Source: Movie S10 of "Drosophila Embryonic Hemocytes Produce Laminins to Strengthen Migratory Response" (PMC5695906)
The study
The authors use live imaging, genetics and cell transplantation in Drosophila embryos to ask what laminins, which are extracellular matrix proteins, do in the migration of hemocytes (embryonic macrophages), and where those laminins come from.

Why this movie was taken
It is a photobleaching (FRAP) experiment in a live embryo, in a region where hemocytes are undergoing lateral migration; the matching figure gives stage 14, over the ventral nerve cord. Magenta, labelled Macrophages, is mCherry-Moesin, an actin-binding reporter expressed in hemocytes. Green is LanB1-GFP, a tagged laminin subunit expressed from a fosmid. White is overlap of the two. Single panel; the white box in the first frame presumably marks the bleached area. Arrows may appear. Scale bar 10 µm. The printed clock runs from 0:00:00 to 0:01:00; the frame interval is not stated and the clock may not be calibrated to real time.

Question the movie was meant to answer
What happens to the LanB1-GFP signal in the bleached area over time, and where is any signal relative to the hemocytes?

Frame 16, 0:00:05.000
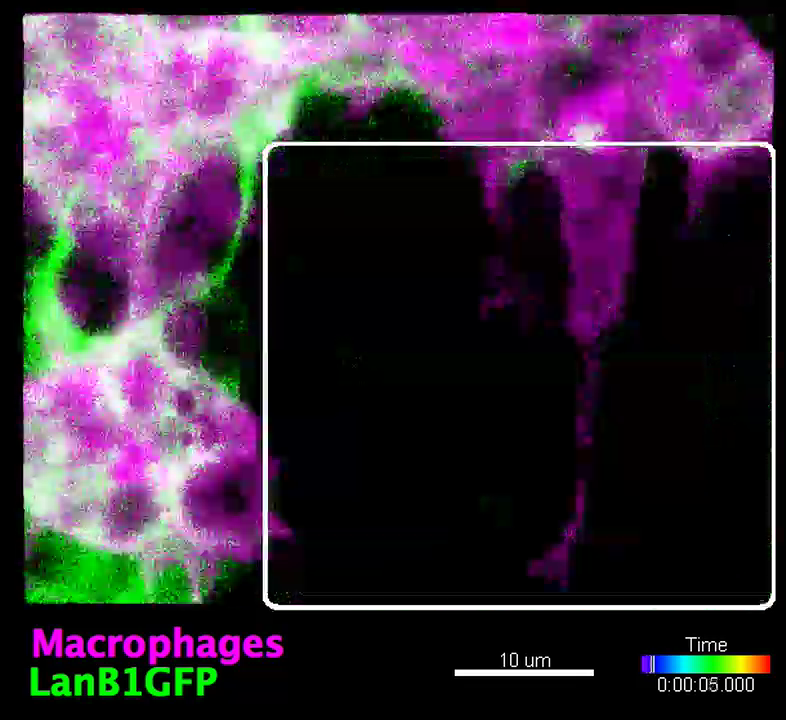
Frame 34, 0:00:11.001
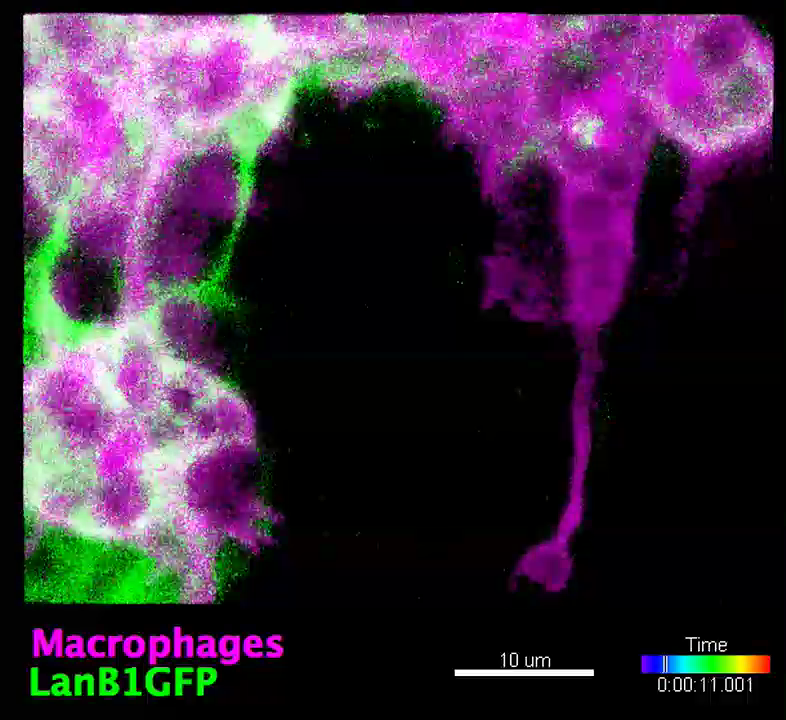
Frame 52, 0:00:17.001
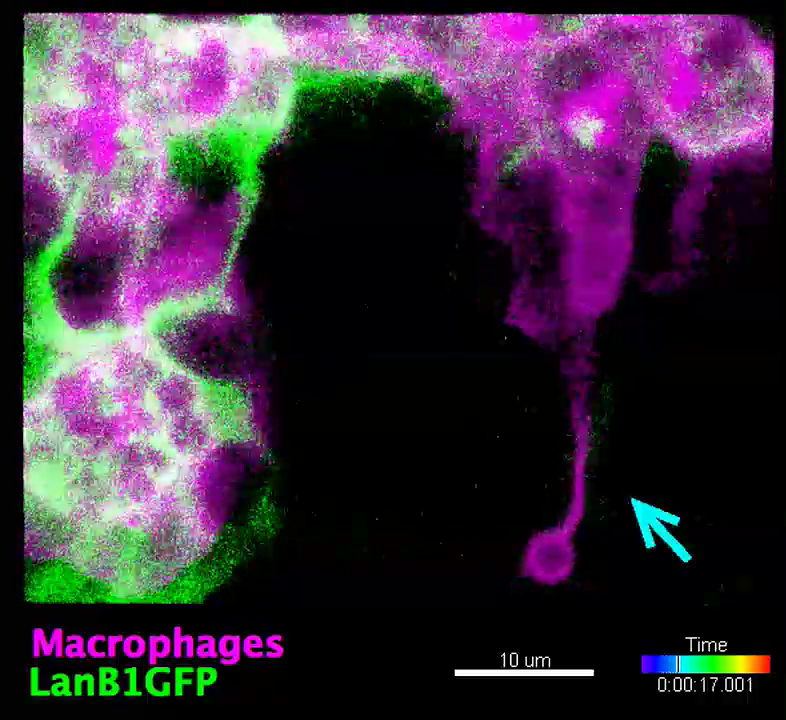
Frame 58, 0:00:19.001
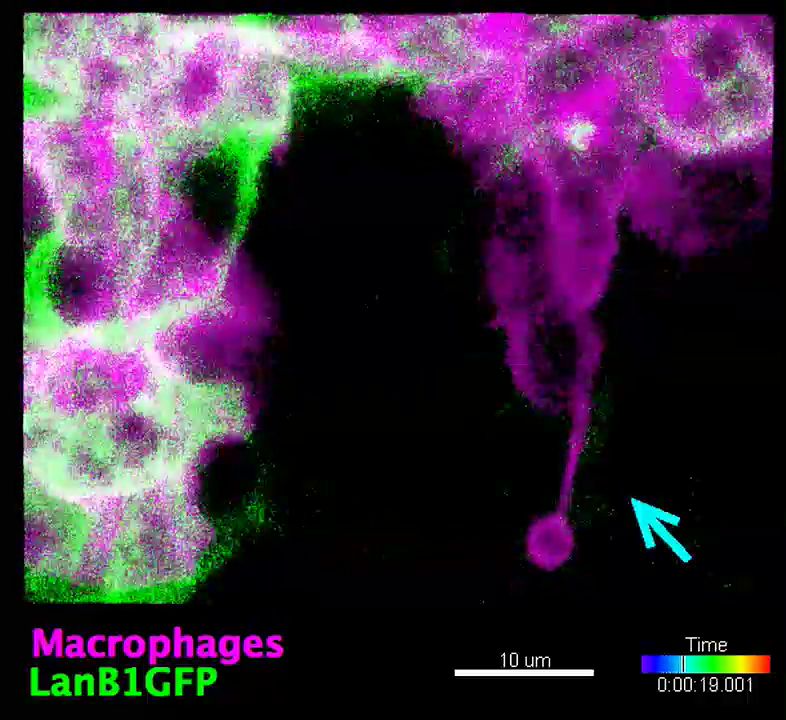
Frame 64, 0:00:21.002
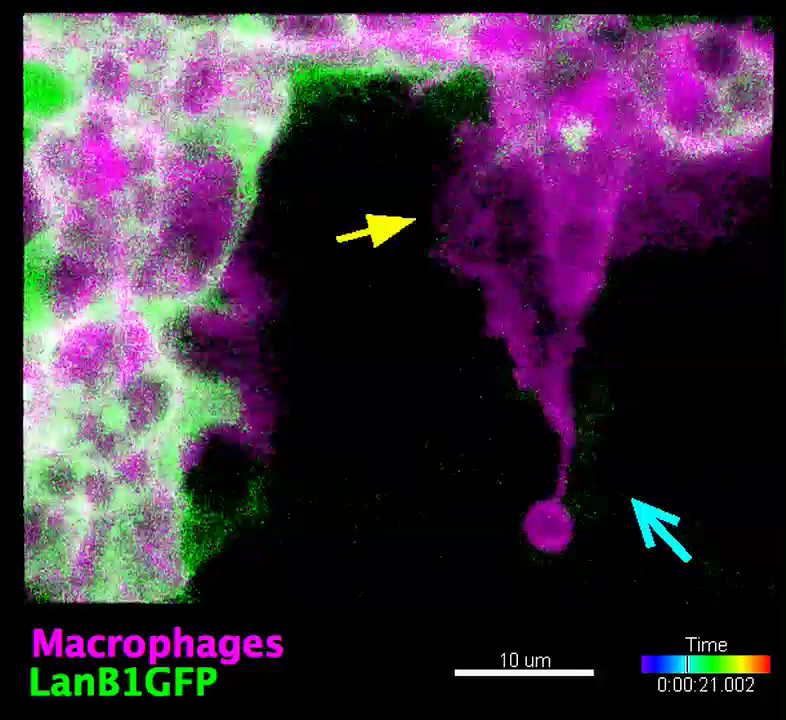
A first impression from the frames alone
Laminin returns on one flank of the process, while the richer pre-bleach mesh on the other flank largely fails to refill. Seen: before the bleach the brightest laminin inside the box was the band and mesh on the side-lamella flank. Afterwards that ground stays nearly dark apart from the thin arc, although lamellae sweep it repeatedly. The opposite flank builds a lasting laminin line from about frame 47 to the end. This qualifies the notes' claim that recovery follows the old pattern. Inference: secretion may be polarised to one flank, only that flank may have an open fluid path, or the dark mesh may be mature matrix whose binding sites are full. A purely uniform supply from the hemocyte predicts a more even return.

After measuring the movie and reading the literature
Bleached laminin returns mainly on one side
In one filmed fly embryo, around one blood cell's protrusion, bleached laminin came back about three times more on one side than on the other by a drift-corrected estimate that depends on the alignment, and the movie cannot tell whether fluid access, slow exchange, depth or directed secretion is the cause.

The tests that would explain this finding cannot be run on this movie: no volume marker, no z-stack, no second embryo. What follows rests on 1 process in 1 embryo, and none of the 3 other laminin movies I opened contains a bleach.

Hemocytes here crawl in the narrow gap between nerve cord and epidermis. After LanB1-GFP was bleached, more came back on the right of one cell's process than on the left. Corrected for a drift of about 32 px, ground that had been bright recovered to 23% on the right and 6.5% on the left, a ratio of 3.6, and the difference holds at equal starting brightness. It is sensitive to alignment. The right exceeds the left at 42 of 42 common shifts in the full region but at 38 of 42 in a narrower one, with ratios from 0.47 to 7.3; letting each flank have its own shift makes the extremes overlap there. Close to the process, at 40-80 px, the flanks nearly agree.

Parts of the first reader's account need changing. The left mesh was wider but not brighter than the right line. It is not empty afterwards: an arc and a node return in place, and left signal grows late in the movie. Return broadly follows the old pattern. The lasting line on the right is confirmed, with visible strength that varies as the cell covers it.

My first draft used that covering as evidence for a fluid pocket. The null test went against it. A frozen image under the same moving mask gives the same relation with cell width (-0.96 against -0.92), and the left flank shows it too. The sum inside and outside the cell is steady only late; it grows over the whole movie, which deposition or binding would also give. I withdraw that argument.

Fluid access remains my leading reading, at 40%, mainly because it is published for this gap: halos and trails of laminin match secreted GFP, fluctuate within seconds, and laminin has a mobile fraction (PMC5714436). A slow bound mesh (25%) and a change of depth on the left (20%; the lower-left patch has no good late match) are close rivals. Polarised secretion (10%) is untested; the left also returns, and lower-right ground recovers without overlap by the imaged cell. Contact time alone is argued against.

The paper shows this experiment in Figure 3D, with arrowheads on both flanks, and reads deposition; I found no flank comparison. What is left as new is one uneven return in one embryo.

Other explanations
(1) Bound, slowly exchanging or saturated mesh on the left, about 25%. For: at equal pre-bleach intensity left returns 4-5 times less. Against: pre-bleach sharpness did not sort the difference; bound and free GFP not separated. (2) Depth or focus change, or loss of out-of-focus haze on the left, about 20%. For: lower-left patch has no good late match (0.31); green outside the box at the top falls 211 to 116 at the bleach while red stays (188 to 190). Against: arc and node return in the same plane. Needs a z-stack; not available. (3) Flank-polarised secretion, about 10%. For: the right line first appears beside the mid to distal process, and its sum keeps growing. Against: left structures also return; lower-right recovery without contact. No secretion site is seen, so it is untested, not refuted. (4) Display floor or registration alone, about 5%. For: post-bleach box clipped near zero (1.8); 4 of 42 shifts in the narrow region reverse or erase the ratio. Against: 42 of 42 in the full region do not, and matched intensity should remove a uniform floor. Contact time as sole cause is argued against: at equal contact (0.1-0.3) left 5.9, right 26.2.

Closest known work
Nearest: PMC5714436 (Matsubayashi 2017, opened in passages): same tissue and cells, LanA and LanB1 halos and trails, FRAP with a mobile LanA fraction, halos explained by hemocytes opening space. Left as new: only a left-right difference in LanB1 return about one process, in one embryo. PMC5695906 (source, opened): same recording, deposition reading. PMC7332994 (opened in passages): embryonic ECM half-life about 7-10 h, collagen IV and perlecan; no laminin FRAP in the passages read. PMC10390342 (opened in passages): nerve-cord collagen IV, not laminin recovery. Searches showed no closer title.

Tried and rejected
Withdrawn: GFP-versus-cell-width correlation as evidence for a fluid pool; a frozen image reproduces it and the left flank shows it too. Also withdrawn: the near-constant inside-plus-outside sum as evidence against deposition; it holds only late (CV 0.16 at time points 44-60, 0.36 and 0.24 earlier) and the sum grows throughout. Contact time (r=0.24, fails at matched contact). Sharpness as the sorter. Fresh deposit on ground just vacated: no rise on either side (left 8.6 to 6.9; right 21.2 to 20.6; a few right values contain the drawn arrow). Repeated frames are a playback hold. Real time per frame not settled.

